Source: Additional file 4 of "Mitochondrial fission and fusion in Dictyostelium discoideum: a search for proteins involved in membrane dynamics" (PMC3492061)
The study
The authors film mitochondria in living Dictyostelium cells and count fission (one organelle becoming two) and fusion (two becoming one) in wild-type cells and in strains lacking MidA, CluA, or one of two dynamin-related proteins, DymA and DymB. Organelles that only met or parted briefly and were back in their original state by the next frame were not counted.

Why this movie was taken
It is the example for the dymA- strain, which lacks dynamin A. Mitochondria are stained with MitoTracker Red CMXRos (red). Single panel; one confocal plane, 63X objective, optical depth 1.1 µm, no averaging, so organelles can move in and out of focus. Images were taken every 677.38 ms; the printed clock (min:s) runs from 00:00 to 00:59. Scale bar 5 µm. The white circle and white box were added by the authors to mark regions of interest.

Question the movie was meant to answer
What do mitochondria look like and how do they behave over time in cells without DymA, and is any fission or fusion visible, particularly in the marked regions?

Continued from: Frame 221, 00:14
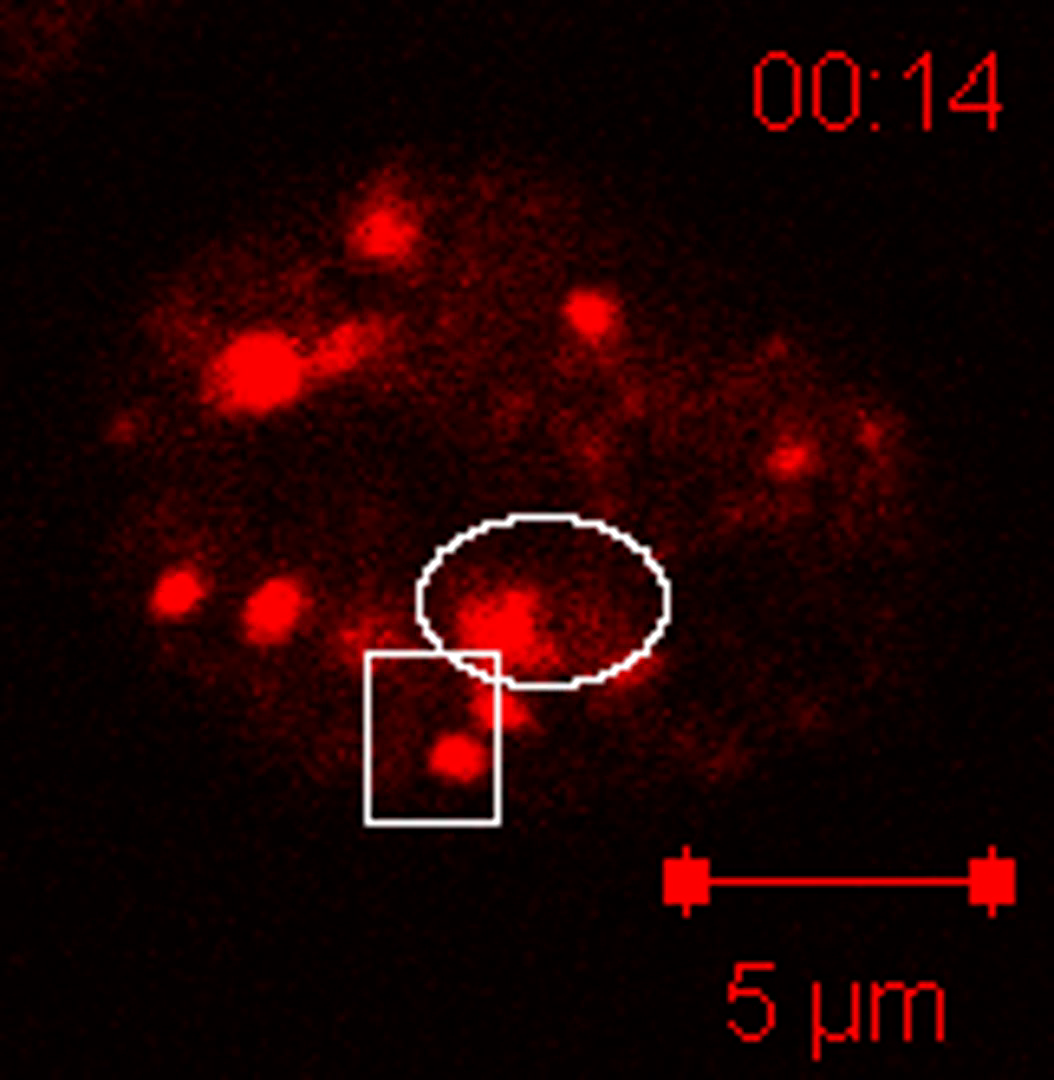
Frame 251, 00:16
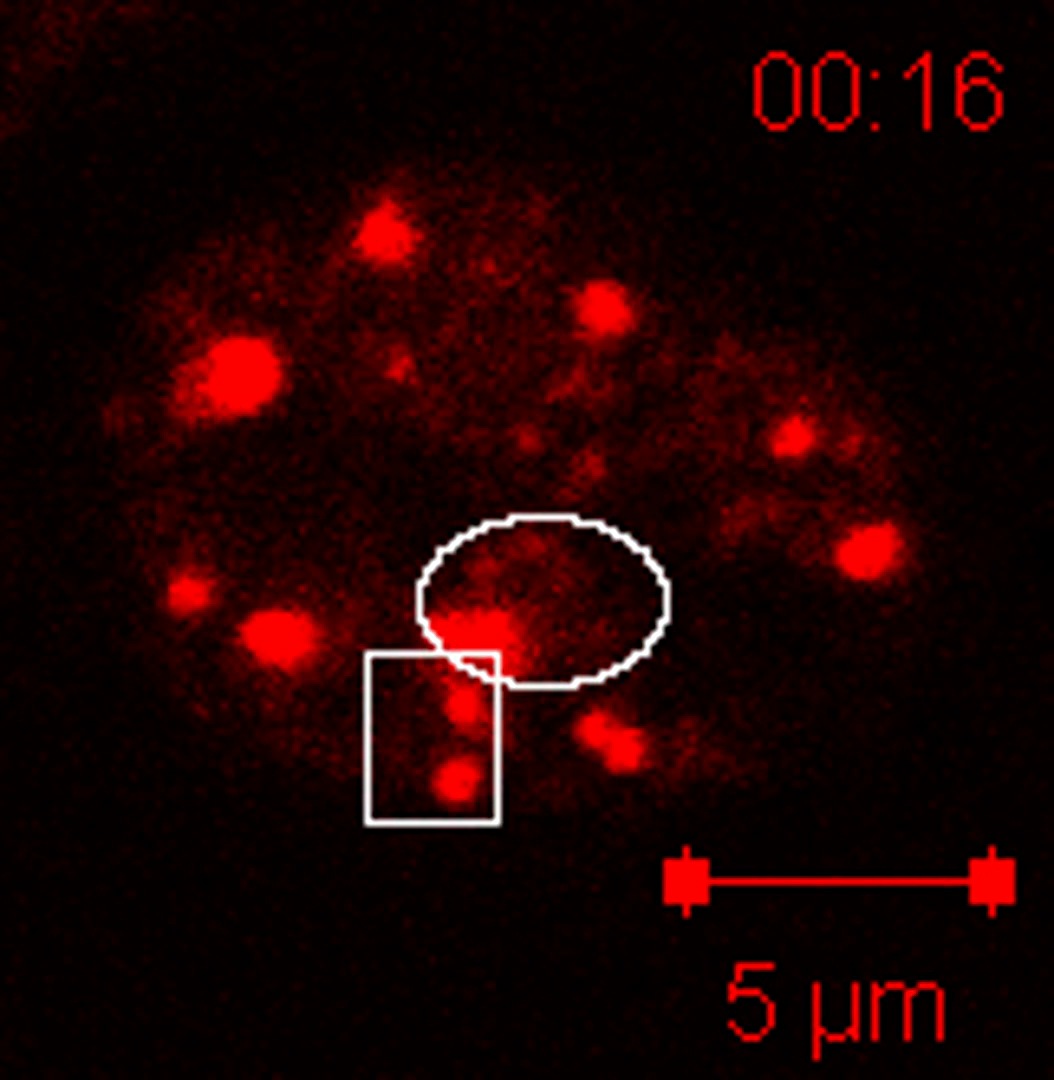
The largest mitochondrion and its neighbour part, so their contact was probably docking and not fusion in this DymA-lacking cell. A dark gap replaces their neck by 00:15. The neighbour then fades, and a faint spot about 2.6 µm away at 00:16 may be the same organelle leaving focus. A brief fusion followed by division cannot be excluded, but no single stable product ever formed.

The candidate division near the cell margin also stays unresolved. Its dim product disappears, while the bright part shifts inward and broadens, which could mean rejoining or simply a better-focused section.

Beside the circle, haze sharpens into a two-lobed mitochondrion with centres about 0.6 µm apart. It may be constricting or be two touching organelles, and its later behaviour should tell. A large mitochondrion likewise sharpens from haze in the arm, so it was probably not newly formed.

The boxed pair stays separate, while the upper member and the circle's mass lie close together, again without clear evidence of fusion.

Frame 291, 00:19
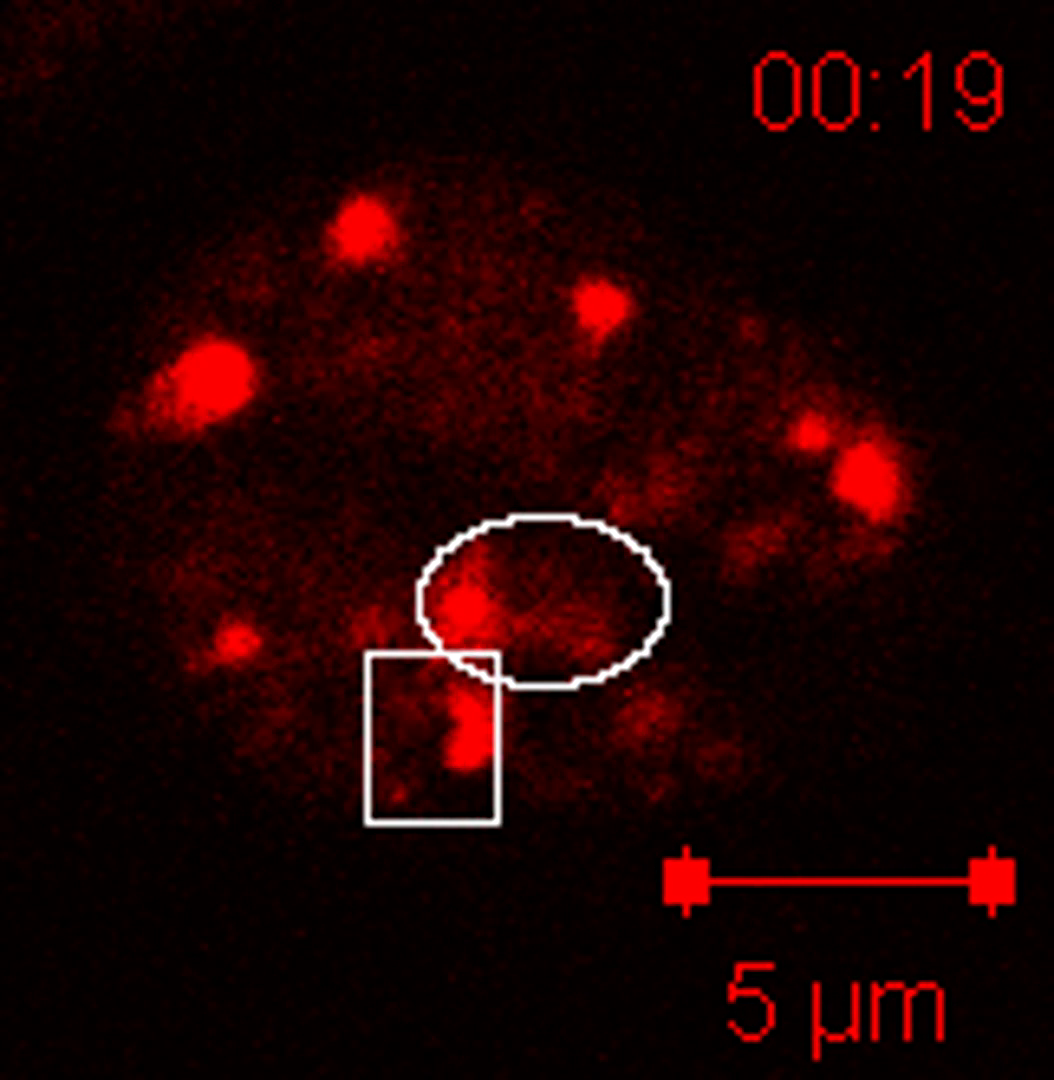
The two boxed mitochondria join again and now give the best fusion candidate in this DymA-lacking cell. Their centres close from about 1.2 to 0.7 µm by 00:18, and the pair then stays together through successive images while its notch softens into one upright body about 1.3 µm long. That outlasts a momentary touch, but these organelles have parted repeatedly, so close docking remains possible until they are seen to stay joined.

The two-lobed mitochondrion beside the circle does not divide while in view. It turns, its waist becomes less distinct, and it looks compact before fading to haze at 00:19. Rounding up, or tilting so that one lobe lies behind the other, would explain this.

In the arm, a large mitochondrion travels about 1.2 µm to lie next to a smaller one, probably by motor-driven transport, without clear fusion. The circle's mass moves away from the boxed pair, arguing against a stable connection between them. The candidate division product near the margin fades, leaving that event unresolved.

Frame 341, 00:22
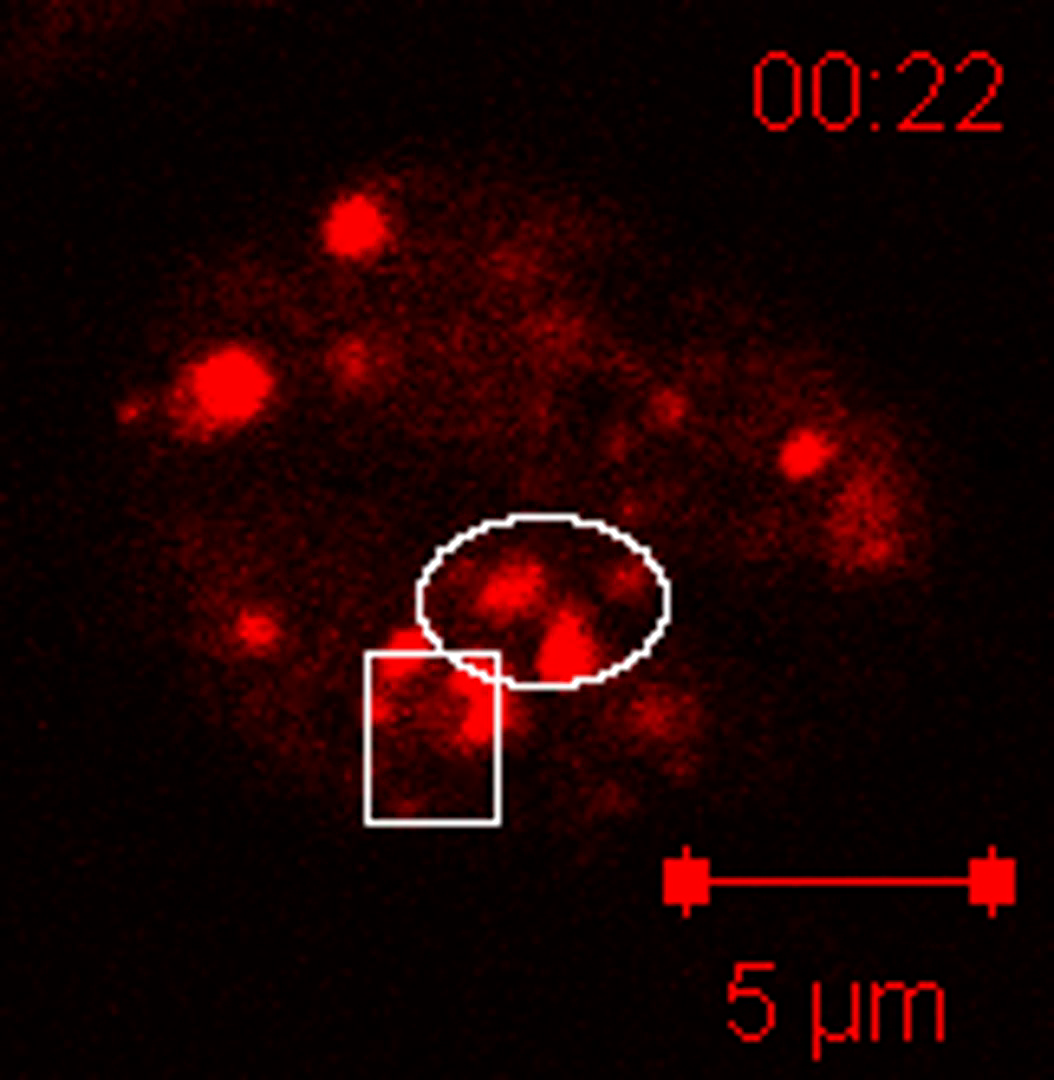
The best fusion candidate, the upright boxed mitochondrion, does not hold. It stays intact into 00:20, then breaks up within one image into a dimmer patch and a part near the box's upper edge about 1 µm apart, and an oblique body reforms by 00:21. Such rapid parting and rejoining fits docking better than stable fusion, although mixing with the circle's mass and focus loss make identities uncertain. A separate neighbour has also come in at the box's upper corner.

The circle now holds two distinct mitochondria about 1.3 µm apart, but they are probably not fission products. One sharpens from haze already lying apart at 00:20, then shifts about 0.8 µm to the circle's lower edge; the other may derive from the earlier mass.

In the arm, the large mitochondrion fades to haze while its small companion stays sharp. They evidently lie at different depths and have not merged. A small organelle sharpens beside the largest mitochondrion, but no budding is visible.

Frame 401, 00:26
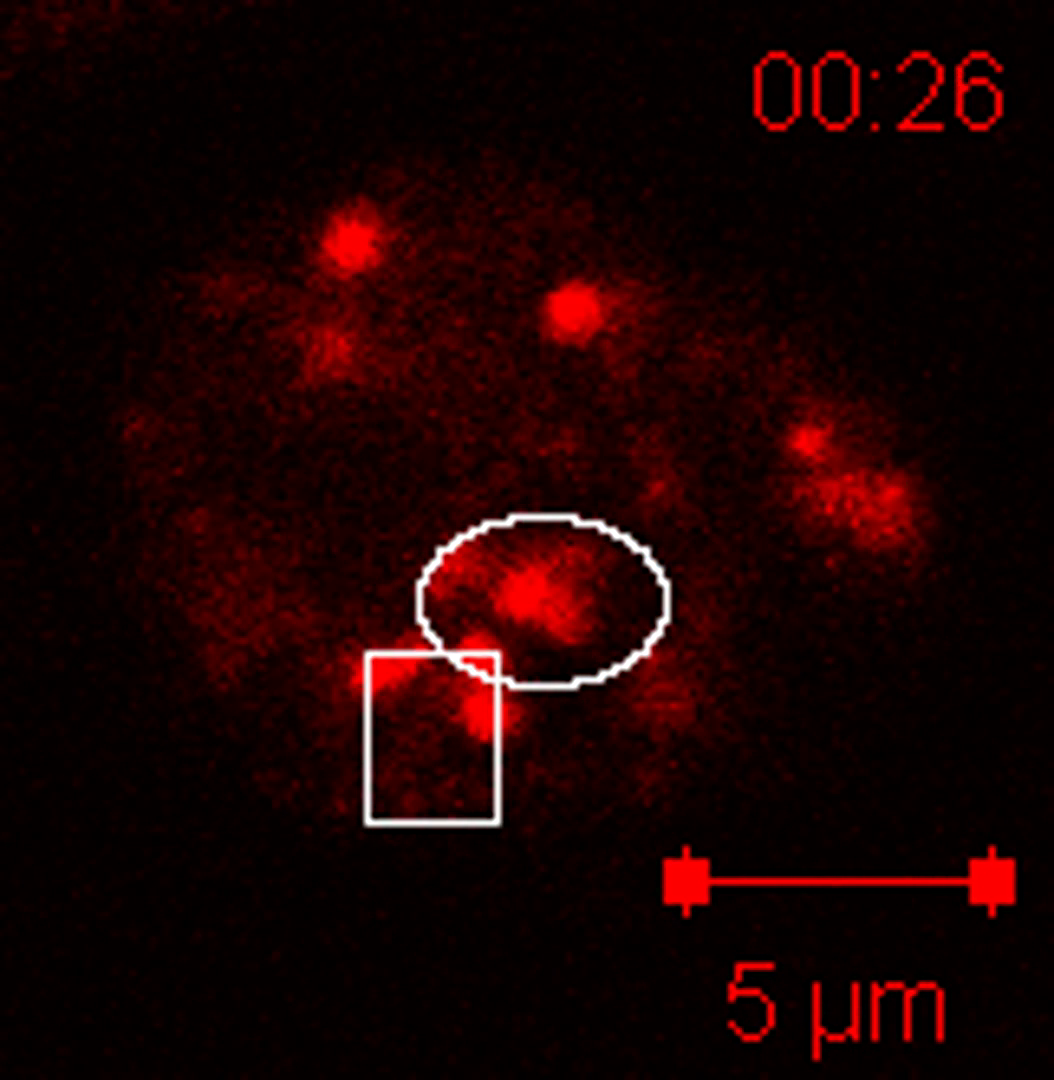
Two mitochondria in the circle come together, giving the best fusion candidate in this cell so far without DymA. Their centres close from about 1.3 to 1.0 µm at 00:23, where they touch with a shallow groove. By 00:24 they have become one bright body with a dim tail, which lengthens to about 1.4 µm. The circle's total signal changes by only about a tenth as two become one, so merger or overlap fits better than one partner simply dropping out of focus. The brighter body seems to move onto the dimmer one, so sliding over or under it would look the same. By 00:25 a small bright core lies beside a broad blur, which fits two organelles at different depths; no second sharp body has returned by 00:26.

The largest mitochondrion fades where it lies within about two seconds, without visibly splitting, so it probably left the focal plane; local loss of dye is less likely. Another sharpens from a faint spot near the upper cell margin, probably moving the opposite way.

In the box, the left neighbour disappears and returns while the right-hand body persists, with two lobes just under 1 µm apart at 00:26. In the arm, the large organelle and its small companion both remain distinguishable, favouring contact or overlap.

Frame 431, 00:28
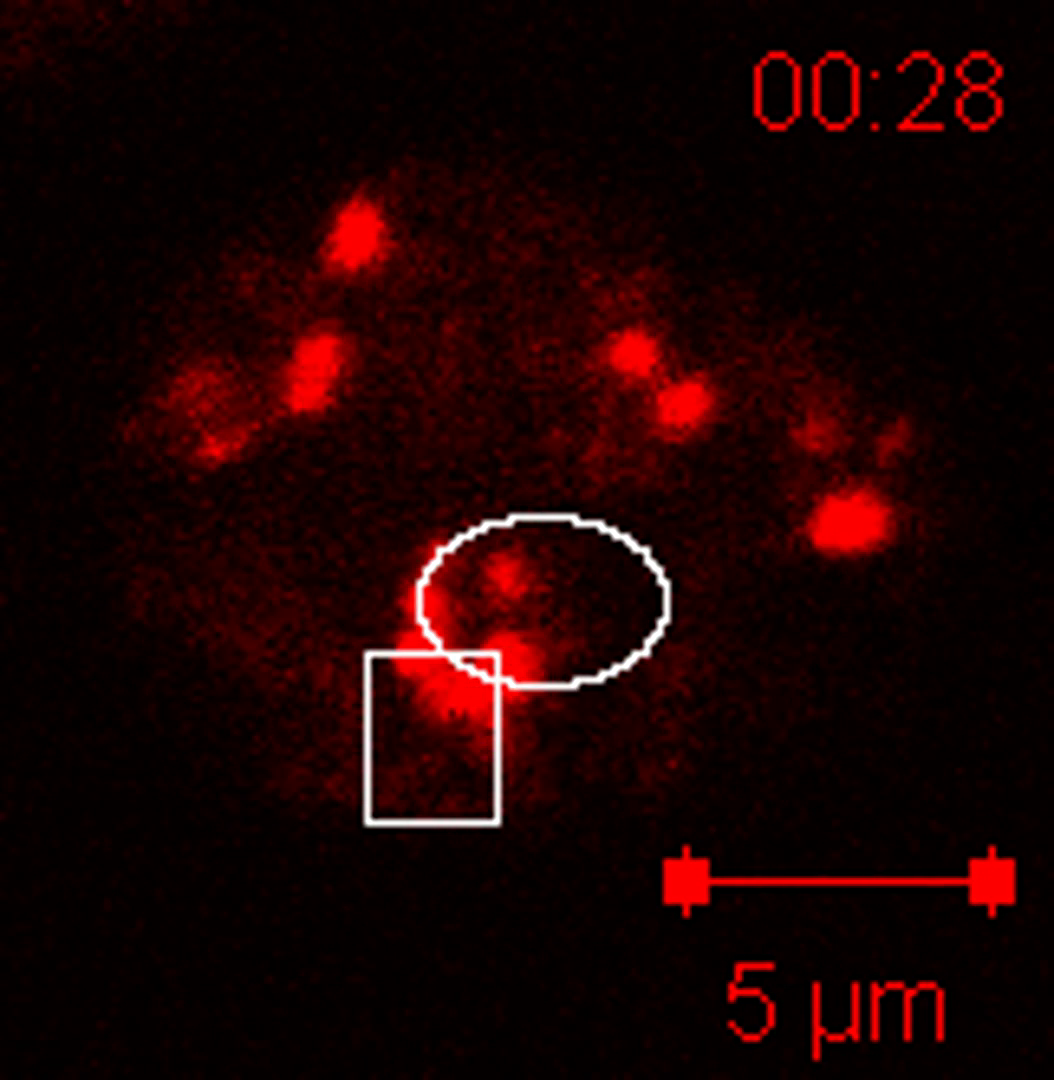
A mitochondrion near the upper cell margin goes from one body to two, giving another possible fission without DymA. It becomes two-lobed by 00:27, rounds into one compact body, then resolves by the end into two organelles about 1.2 µm apart. Faint haze already lay beside the original body, so a neighbour could instead have entered focus, overlapped it and slid aside; the pair must stay apart to count.

In the circle, the presumed merged mass shrinks to a compact body and then dims, which fits one partner, then the other, leaving focus better than stable fusion. A mitochondrion outside the circle travels about 1 µm toward the box in one image, probably motor-driven, and may have joined the cluster there. That cluster now forms a continuous arc, but several touching organelles would look the same.

In the arm, the large mitochondrion sharpens clear of its dimming companion, so those two had not fused.

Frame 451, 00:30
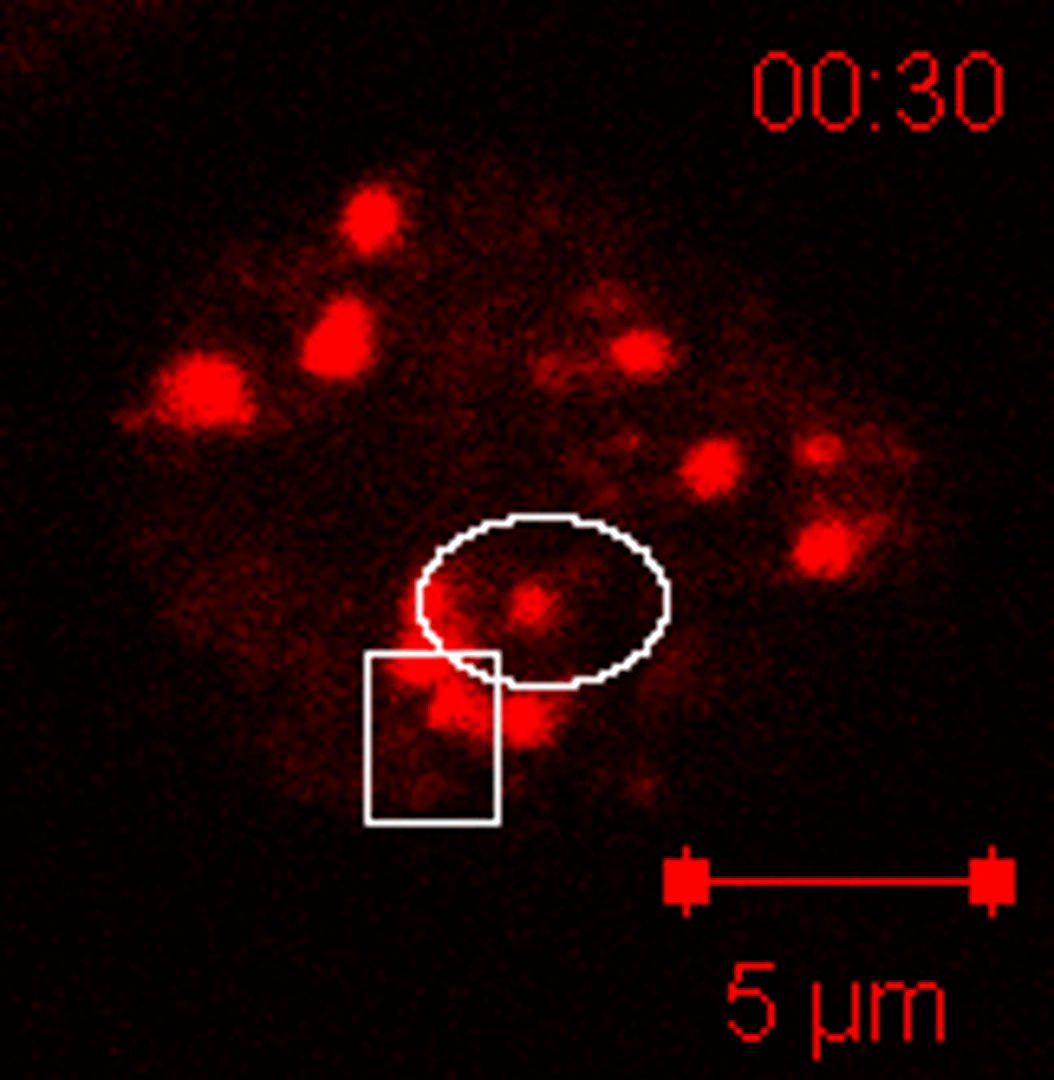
The two mitochondria near the upper cell margin keep separating, strengthening this candidate for fission without DymA. Their centres move from about 1.2 to 1.7 and then 2.2 µm apart, mostly because the inner one travels while its partner stays put. Separation across successive images is more than a flicker, but an overlapping neighbour moving away would look the same.

The arc at the box breaks into lobes as the body at the circle's lower edge shifts outward and notches open between its parts. It was therefore probably several touching organelles. Inside the circle, a small mitochondrion lengthens to about 1 µm, then is compact again one image later without visibly dividing.

The largest mitochondrion sharpens from haze where it had faded, supporting a return to focus with its dye retained. The mitochondrion between it and the circle becomes lobed and then compact and broader; fusion is possible, but a neighbour passing through focus fits as well.

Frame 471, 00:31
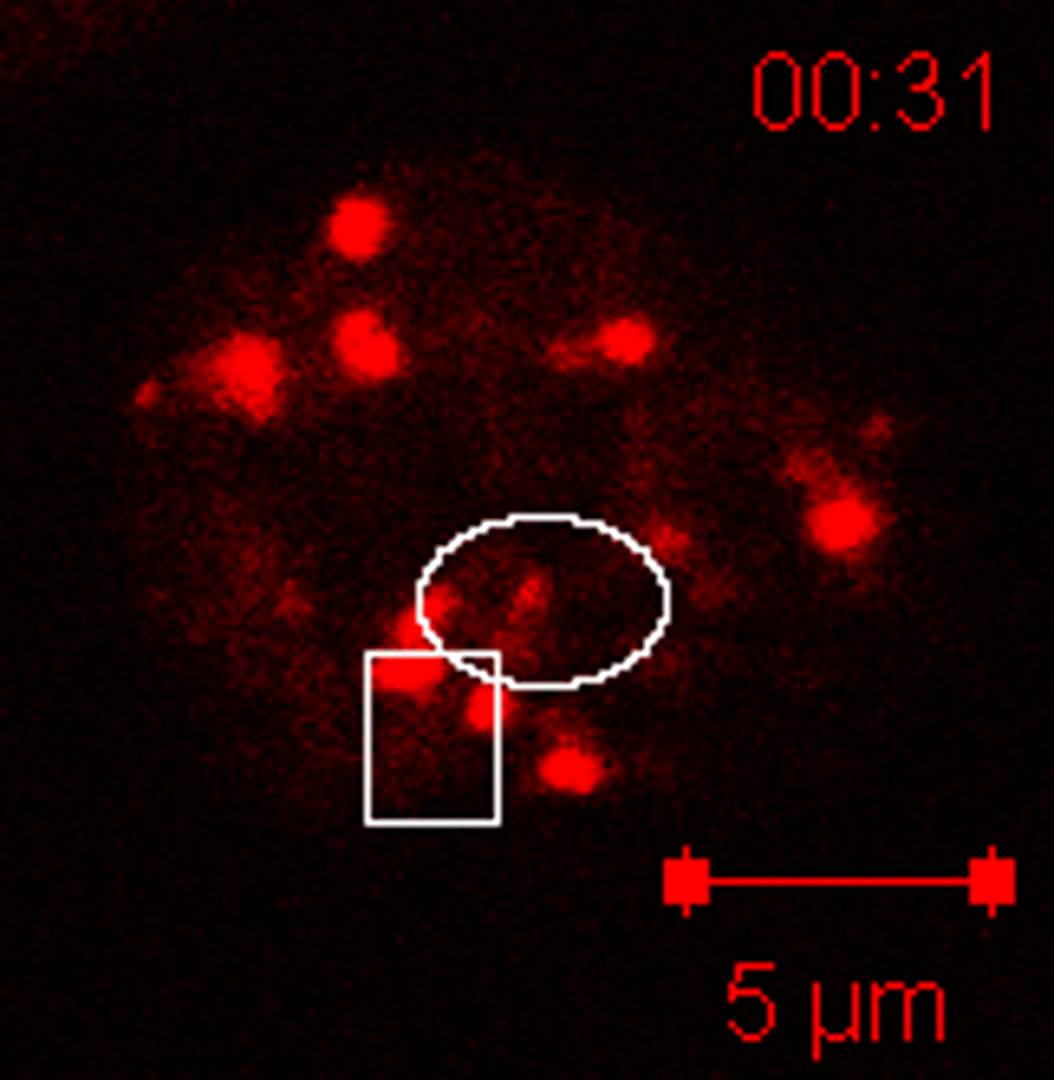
The cluster along the box comes apart, so it was touching organelles or division within it. The mitochondrion below the circle lengthens as it pulls away, then rounds up, and its distance from the body at the box's upper corner grows from about 1.0 to 1.7 µm. That corner body then parts from the one along the box's upper edge. Fission could contribute, but earlier repeated contact favours undocking. The upper-edge body still runs continuously toward the circle's edge.

The largest mitochondrion shifts about 0.7 µm inward and clears a small spot that its faint outer tail had covered. A spot of this size already lay there, separate, before the largest one left focus and after it had gone. It is therefore probably an independent small mitochondrion that was briefly overlapped, and not a fragment newly shed without DymA.

An inner mitochondrion between the circle and arm, probably one of the candidate division pair, vanishes within one image. It may be the faint spot now nearer the circle, leaving focus, so that division cannot be confirmed. The circle's own small mitochondrion also dims.

